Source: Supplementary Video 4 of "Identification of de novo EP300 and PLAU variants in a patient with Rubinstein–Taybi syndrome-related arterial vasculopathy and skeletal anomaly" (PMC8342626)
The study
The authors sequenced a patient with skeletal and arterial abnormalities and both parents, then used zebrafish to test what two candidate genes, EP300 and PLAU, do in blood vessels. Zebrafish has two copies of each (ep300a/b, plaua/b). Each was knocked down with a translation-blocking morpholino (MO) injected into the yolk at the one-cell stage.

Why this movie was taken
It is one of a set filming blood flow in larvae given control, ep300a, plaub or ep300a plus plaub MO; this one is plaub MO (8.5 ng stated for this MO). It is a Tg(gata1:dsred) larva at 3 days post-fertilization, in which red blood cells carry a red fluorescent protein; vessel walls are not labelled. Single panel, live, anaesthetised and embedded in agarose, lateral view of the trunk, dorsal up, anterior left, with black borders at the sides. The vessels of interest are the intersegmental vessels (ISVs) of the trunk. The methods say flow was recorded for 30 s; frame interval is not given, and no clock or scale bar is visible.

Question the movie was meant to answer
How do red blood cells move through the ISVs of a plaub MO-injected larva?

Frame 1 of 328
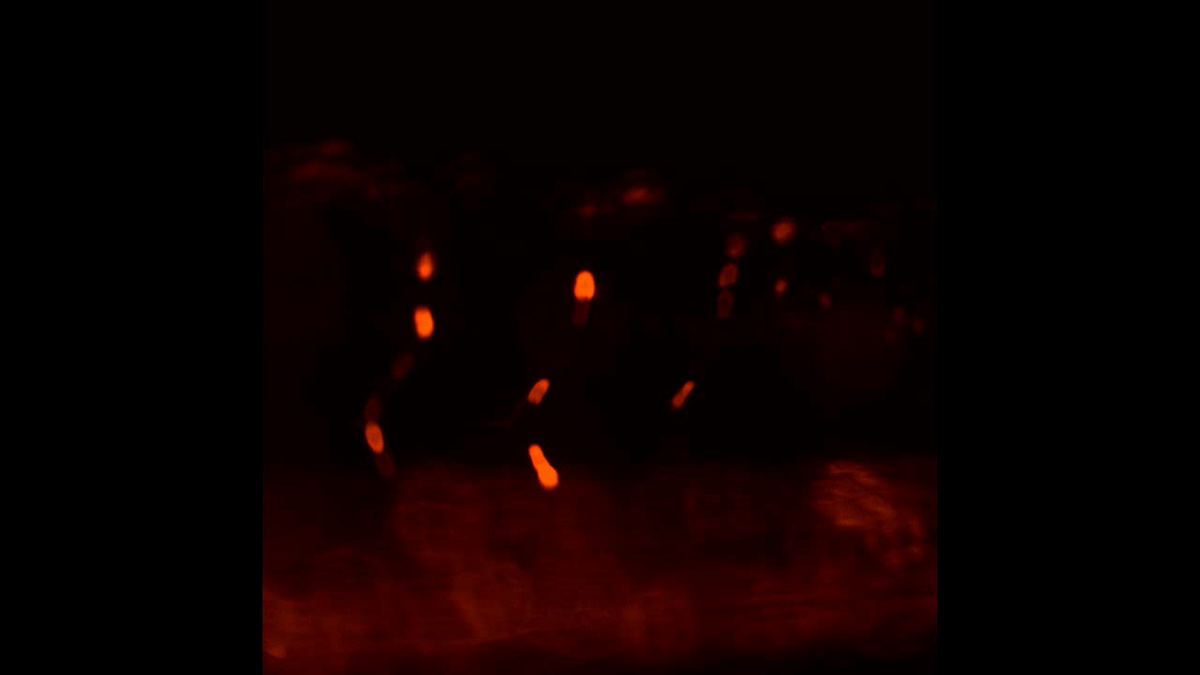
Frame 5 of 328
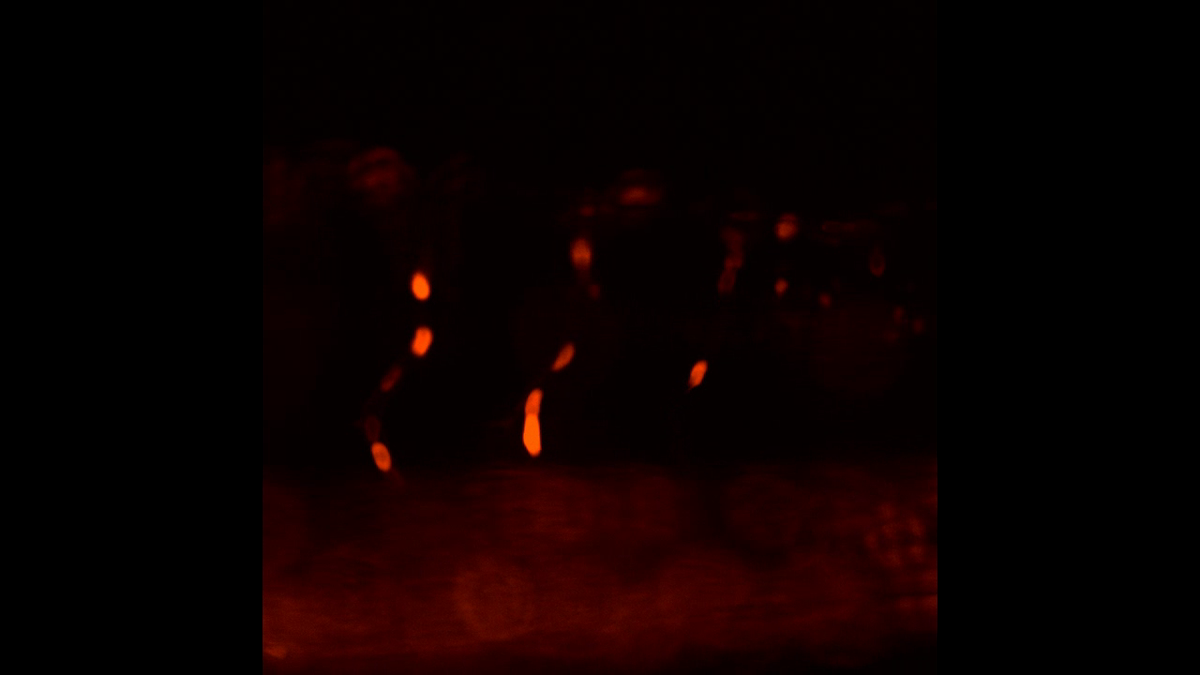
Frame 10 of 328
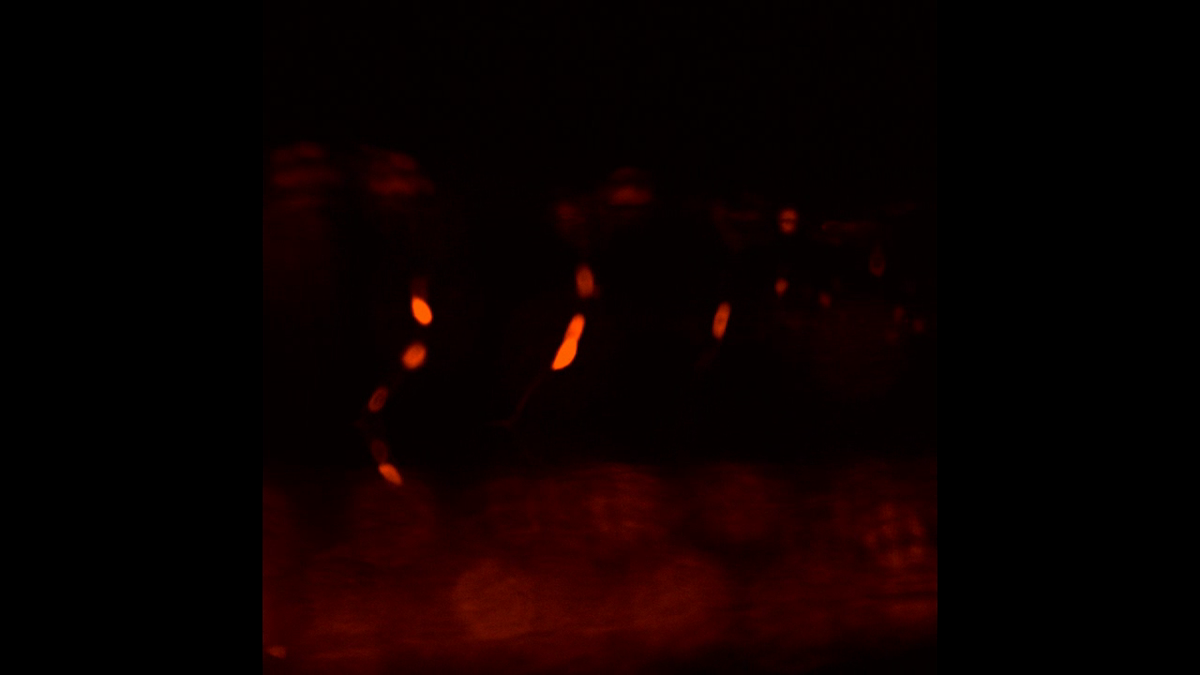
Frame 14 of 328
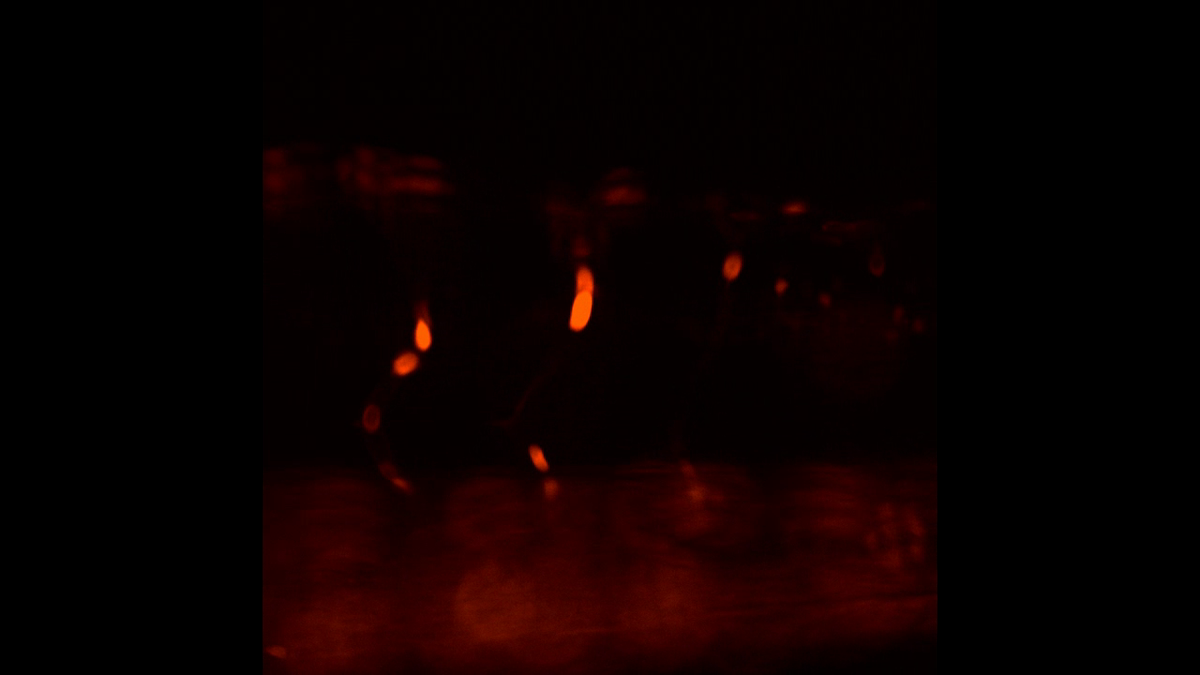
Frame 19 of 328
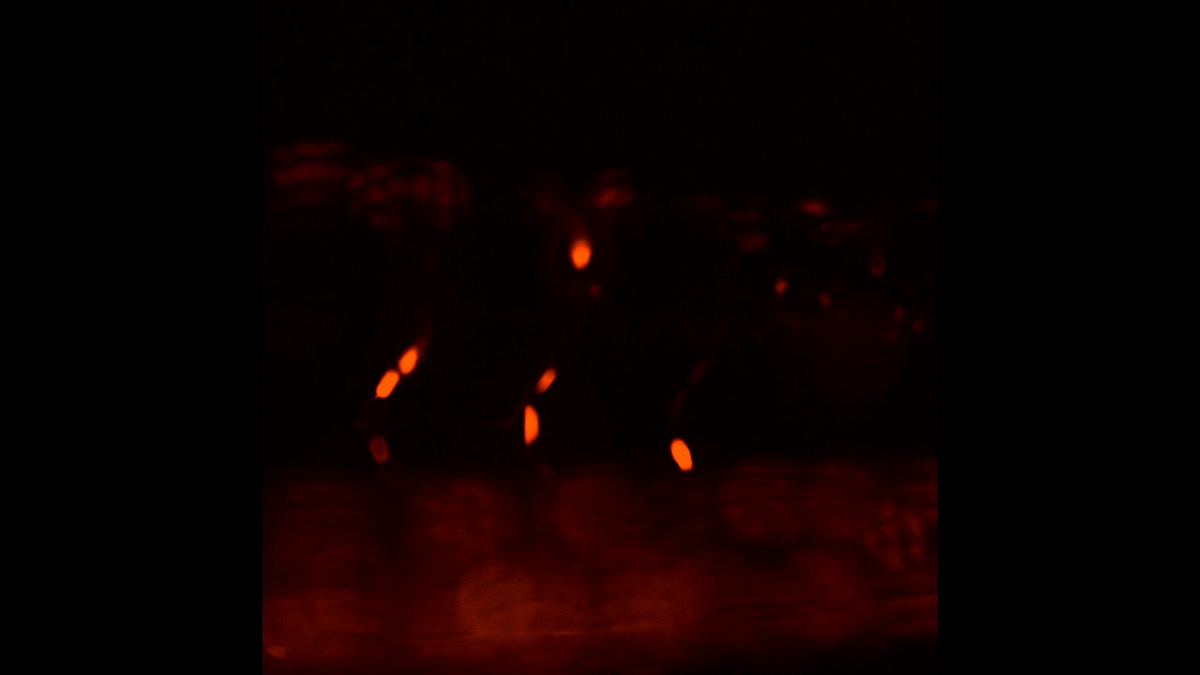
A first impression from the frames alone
A fourth ISV position may carry no red cells for the whole movie. The ventral roots of the three perfused ISVs are about equally spaced. One more interval posteriorly still falls inside the field, yet none of the sampled frames shows a file of red cells climbing or descending there. What does lie there is a set of small fixed dorsal spots and, near the predicted root, a fixed granular patch. The small spots look fairly sharp, so complete loss of focus is not an obvious explanation. The vessel could be missing, closed, perfused only by plasma, or at another depth. If it is closed, the main phenotype of this larva may lie outside the three vessels the notes followed, and the missing outflow path could affect pressures in the neighbouring posterior ISV. ISVs are known to recur once per segment on each side; non-perfusion is inferred.

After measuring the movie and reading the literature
One trunk vessel position carries no moving cells
In one plaub-knockdown fish larva, no red blood cell was seen moving through the fourth of four expected trunk vessel positions in 30 seconds while its three neighbours carried dozens, but the movie cannot show whether that vessel is blocked, missing or carrying only plasma.

What cannot be decided comes first. Walls and plasma are unlabelled and there is one plaub larva, so closed, absent and plasma-only vessels cannot be separated, nor can plaub be named as the cause.

What is seen is firm. Each trunk segment should hold one intersegmental vessel (ISV) per side. Three are perfused here, ISV1 downwards and ISV2 and ISV3 upwards. The fourth position lies inside the field, yet 0 intensity peaks cross mid-height there, against 32, 34 and 26 in its neighbours over 300 unique frames. No path appears at any contrast. Defocus is an unlikely reason: red cells of the opposite side, blurred to over 100 pixels, are seen moving at anterior positions, and a synthetic moving disc about a tenth as bright scores above position four. Position four does score above its shuffled null, with near-simultaneous changes that I read as flicker, and very slow cells would escape this detector.

The segment is not dark. A faint, almost fixed disc resembles defocused opposite-side cells in radius (7 of 8 fits, about 4-5 cells) and creeps before stopping. A stalled cell is possible, but its early radius is smaller, its flux falls faster than that of two fixed spots, and autofluorescence is not excluded. Blurred fluorescence also lingers about 20 s around a fixed spot at the predicted dorsal end, and none appears just below it. I first took this as a cell in a blind pocket. A further check weakened that: two cells park about 11 s near a perfused ISV junction in the control, and one about 20 s between perfused ISVs in ep300a. The two lobes here vary with correlation only 0.33 and no route in was seen.

Across movies, control and ep300a show 4 of 4 positions perfused; the ep300a+plaub larva has two moving files, one cell-free position and one with fixed cells. That is 1 of 3 other movies, one larva each.

The paper uses this movie in Fig. 7C, marks only the three flowing ISVs, and plots an overall flow score; Supplementary Fig. 1 shows only knock-down efficiency. It reports slow flow and occlusion, not this position. Individual blood-free ISVs are already counted in rasip1 mutants, so this is a new case of a known kind. My best reading is a non-conducting ISV (about 40%), with absence and plasma-only flow at about 25% each. Wall label plus plasma tracer over many larvae would decide.

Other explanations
1. Vessel absent or misrouted, about 25%. For: no path, no wall label. Against: plaub panel Fig. 6F shows wrong branches and shapes rather than clear gaps; but that is another larva.
2. Patent, plasma only, about 25%. For: skimming in a slow network is plausible; the parked cells in control and ep300a show that stationary dorsal cells coexist with perfused ISVs. Against: nothing decisive here.
3. Out of focal depth or field, about 5%. Against: even far-side cells over 100 px wide are detected moving; the predicted path is in field. Sharp fixed spots do not settle focus, as the first reader thought, since similar spots lie along the myoseptum in ep300a.
4. Other, about 5% (for example a skipped or very rarely perfused ISV, with no cell by chance in 30 s).
Separate questions. Is the static disc a stalled far-side red cell? About 50%: size fits 7 of 8 fits and it creeps, but fixed autofluorescence is not excluded, its first radius is too small, and its flux falls more than the spots. Is the gap due to plaub rather than normal variation or mounting? Cannot be assigned with one larva.

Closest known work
Nearest: PMC8380458 (opened), rasip1 mutants in kdrl:EGFP; gata1a:DsRed. Individual ISVs stay unlumenised or collapse up to 96 hpf, the percentage of blood-carrying ISVs is counted, and isolated dorsal luminal pockets are described. Same: single ISVs without blood. Differs: another gene, walls labelled, many larvae. What is left as new: only that one plaub MO larva, and one ep300a+plaub MO larva, each show a cell-free position the source paper does not mention.
PMC10721208 (opened): Marcksl1 KO at 2 dpf, ISV red-cell flux graded to zero per embryo. Same: ISVs without red cells. Differs: embryo-level, another gene.
PMC6737902 (opened): primary ISVs not perfused before secondary sprouts connect; earlier stage, normal development.
PMC5747476 (opened): red-cell occlusion feedback in trunk arteries; no blocked segment in passages read.
PMC8977097 (opened): Svep1 and reduced flow impair ISV anastomosis.
PMC8342626: source paper (opened).
Not opened: PMC8745544.

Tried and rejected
Blind dorsal pocket shown by a lingering cell: withdrawn as evidence of closure. Parked cells occur beside or between perfused ISVs in control and ep300a.
DLAV stagnation as proof of closure: rejected for the same reason.
One cell travelling into the pocket: not supported; two lobes with correlation 0.33 and no visible route in.
Static disc unique to this movie by a numeric scan: inconclusive. The scan gives 5 grey levels in main and up to 3 elsewhere, but the control peak is its own perfused ISV; the uniqueness claim rests on visual maps of 4 movies.
Far-side ISV at position 3: too little clear space.
Granular patch as a stalled cell at the root: it emits, but ep300a has a similar patch below a perfused fourth ISV.
Small fixed spots as stalled cells: unsupported.
Pressure effect on ISV3: untestable here.

